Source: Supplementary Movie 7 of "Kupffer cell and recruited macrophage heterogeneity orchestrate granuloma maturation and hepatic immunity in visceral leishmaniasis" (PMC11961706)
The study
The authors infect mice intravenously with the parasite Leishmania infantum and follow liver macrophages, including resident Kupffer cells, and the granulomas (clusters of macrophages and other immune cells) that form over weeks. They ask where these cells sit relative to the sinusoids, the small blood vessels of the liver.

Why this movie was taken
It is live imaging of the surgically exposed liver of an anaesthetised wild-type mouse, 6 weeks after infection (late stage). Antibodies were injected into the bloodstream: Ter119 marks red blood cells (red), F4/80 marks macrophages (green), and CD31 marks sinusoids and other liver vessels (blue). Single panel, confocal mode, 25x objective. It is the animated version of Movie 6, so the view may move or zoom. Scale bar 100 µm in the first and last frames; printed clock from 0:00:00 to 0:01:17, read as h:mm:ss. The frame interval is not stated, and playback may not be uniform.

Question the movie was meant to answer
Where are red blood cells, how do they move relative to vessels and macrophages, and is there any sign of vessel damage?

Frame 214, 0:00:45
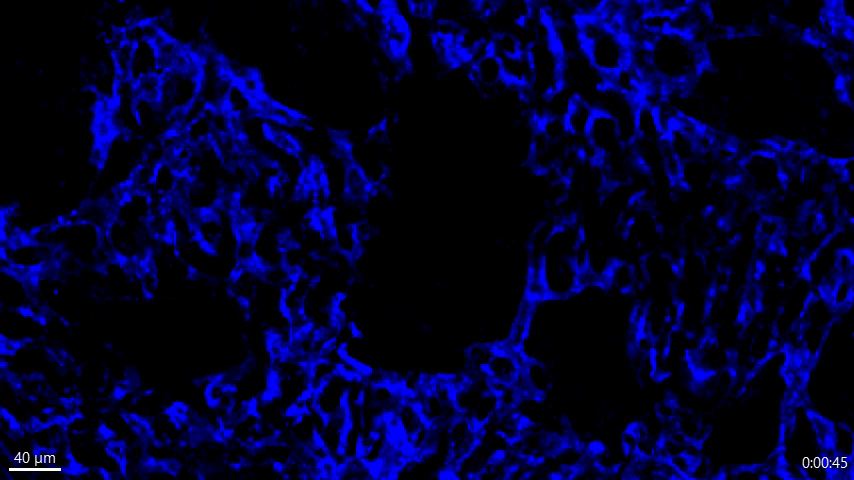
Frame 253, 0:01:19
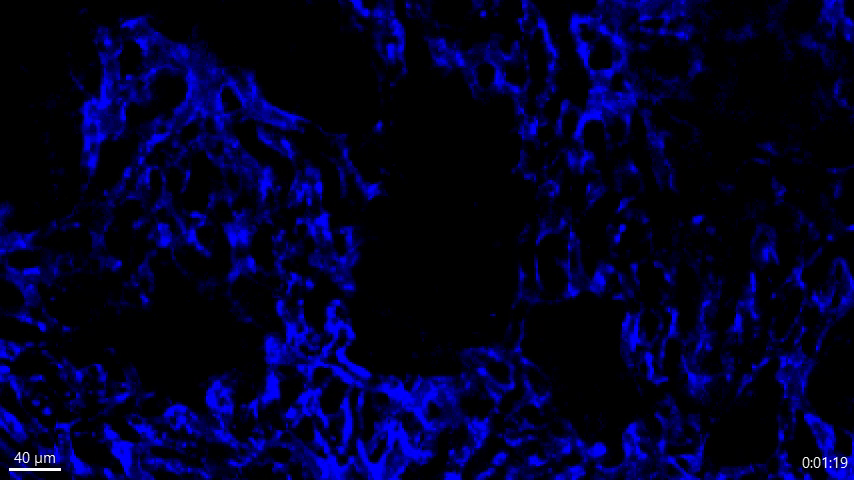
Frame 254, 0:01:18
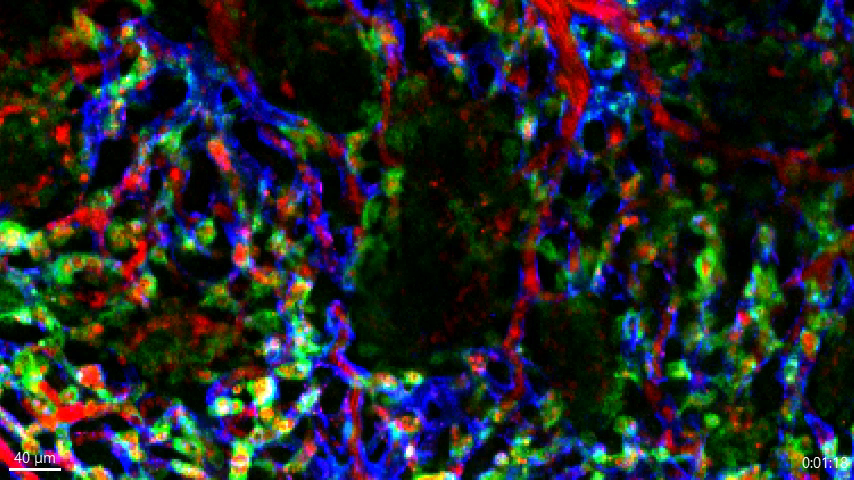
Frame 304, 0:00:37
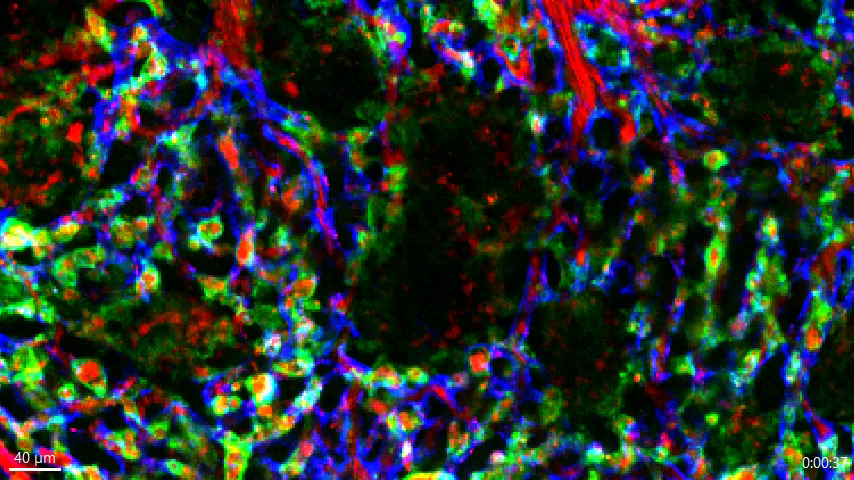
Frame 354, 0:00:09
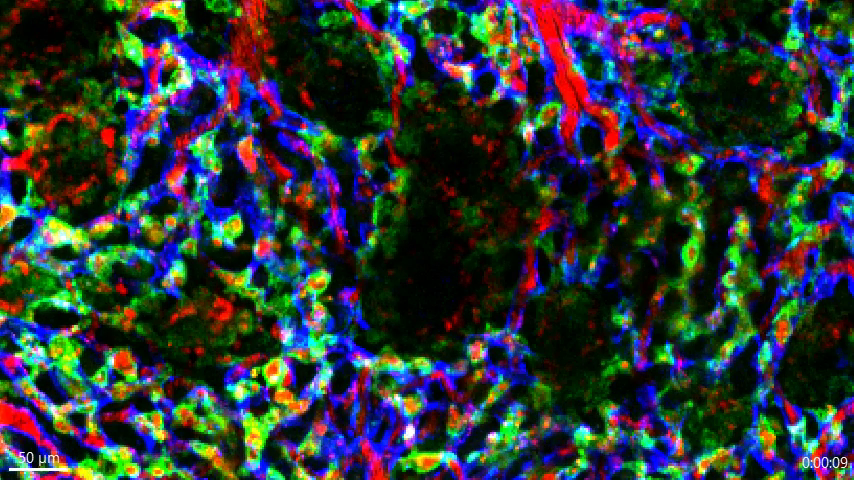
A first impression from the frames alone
A new Ter119 patch appears in a CD31-free gap as the neighbouring channel packs with red cells. Seen: at 0:37 to about 0:44 the gap is nearly free of Ter119 and holds a faint CD31 haze. By about 0:48-0:53 a diffuse Ter119 patch, larger than one red cell, lies there, and it is still present at 1:17-1:18. The adjacent curved channel fills over the same seconds. The notes do not single this patch out, and it is one of the better candidates for local escape or pooling because it arrives late, persists and has no clear CD31 border. Inference: red cells could be pooling in a poorly labelled sinusoid bulge, entering a perisinusoidal space, or being held under a macrophage. The earlier CD31 haze also allows a plane sliding from a wall into a filled lumen.

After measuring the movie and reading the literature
Red cells refill a small granuloma-edge pocket
In one live recording of an infected mouse liver, a small pocket beside a granuloma holds red blood cells, empties for about 13 seconds and fills again with cells that then stay still, which is more like an ordinary blood space than a one-way leak, although a shift of the viewing plane cannot be ruled out.

Do red cells leak into, or pool in, a small pocket beside a late granuloma? The evidence is one pocket, in one recording, of one mouse, in a single optical plane. There is no z-stack or plasma tracer, so whether the pocket is a vessel cannot be settled.

The late patch is real. In Movie 6, the same recording played forwards, Ter119 in the patch is 2-16 at 33-45 s, 80 at 51 s and 130-176 after a minute. It then stays as still as the fixed arc in the nearby lesion, while large vessels flicker.

The patch is not new to its gap. Ter119 filled part of the gap in 14 of 14 frames at the start, thinned, flashed once at 32 s, was almost absent in 13 of 13 frames at 33-45 s, and was back in 28 of 28 frames from 51 s. The first reader's window opened in the empty interval. One caution: the early signal sat up and left of the late one, and inside the exact late outline only 3 of 33 early frames were above 60. The gap is also not CD31-free: a haze lies there for most of the first 45 s and goes before the strong red step.

I first took this for a focal shift timed to the step. A fairer test went against that: the surrounding F4/80 and CD31 structure changes no faster at 42-51 s than earlier, and 7 of 60 random windows change at least as much. Slow drift does run through the movie, and the neighbouring channel loses CD31 as it reddens, so a shift remains possible at about 30%. My leading reading, at about 45%, is a blood-accessible space, probably a poorly bordered sinusoid, that empties, refills and stalls. A faint red thread points to the channel, but the two barely co-vary once the trend is removed (r = 0.18). Escape through the wall, at about 9%, is not excluded.

Such changes are common in this field: 31 CD31-poor spots gain red signal and 39 lose it. That argues against reading this one as special, but does not tell flow from drift.

The source paper already reports stationary red cells in granuloma areas and with macrophages inside sinusoids. Its only figure of this experiment, Supplementary Fig. 3a, has no time course. Red cells in the space of Disse are known from acetaminophen injury over hours. What is left as new is small: one gap that loses and regains red cells within a minute, cause unknown.

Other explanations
1. Slow plane or tissue shift reveals an already filled space (about 30%). For: gap CD31 falls before the strong Ter119 step; channel CD31 falls from 164-178 (37-42) to about 83 at 46-47 and 40 at 60 while whole-field CD31 is level at 36-60; F4/80 similarity and y position drift through the movie. Against: no surrounding change concentrated at the step; the fixed arc barely changes. Channel CD31 falls together with its red rise, so masking by red cells is also possible there.
2. Red cells held by or under a macrophage (about 12%). For: F4/80 cells nearby, still signal. Against: patch F4/80 only 9-25, no ring.
3. Escape through the vessel wall (about 9%). For: no CD31 border when filled, late position differs from the early one, cells stop. Against: Ter119 was in the gap before and left; no breach seen.
4. Noise, bleed-through or splice (about 4%). Against: large sustained change, not followed by CD31 or F4/80, seen in both renderings.
BASE RATE: CD31-poor spots that turn red, 31 gained and 39 lost, or 43 and 49 with lighter smoothing. So such changes are common. This does not separate flow from drift. Of the 43 gained, 10 had been red earlier and CD31 fell inside 19, so earlier redness and CD31 loss are each a minority feature.

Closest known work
Nearest: PMC11961706 (source, passages opened). Same recording and stain; reports static RBCs in granuloma areas and with F4/80+ cells in sinusoids. Left as new: only that one granuloma-edge gap loses and regains Ter119 within a minute.
PMC2410252 (opened in full): RBCs enter the space of Disse within 2 h of acetaminophen; same kind as the escape reading, but toxic injury over hours.
PMC8625948 (passages opened): L. donovani-infected mouse liver, dilated sinusoids, no increased RBC or platelet aggregation and no evidence of endothelial damage; fixed tissue.
PMC2837408 (passages opened): intravital L. donovani granulomas and Kupffer cell migration; no RBC event in the passages read.
PMC10526062 (passages opened): live imaging of sinusoidal flow stasis in sickle mice; different disease and tracer.

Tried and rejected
My first reading, a focal shift timed to the step, was demoted after the unbiased before/after test and 60 random windows. The early-to-late projection is partly circular; in a check early-to-early change was as large or nearly as large in several sectors (upper-left CD31 31.9 early against 24.2 across the event). Tile search for global steps was uninformative: most maxima fall at 58-68, where the late reference begins. Frame-by-frame patch Ter119/CD31 relation before 46 is weak (r = 0.24; differences -0.30). Movie 4 gain/loss counts (4 and 0 CD31-poor; 72 and 83 any CD31) do not test this spot. Bleaching and bleed-through do not fit. Lateral drift of about 3 px was corrected. Duplicated main-movie frames and reversed clock were avoided by using Movie 6.

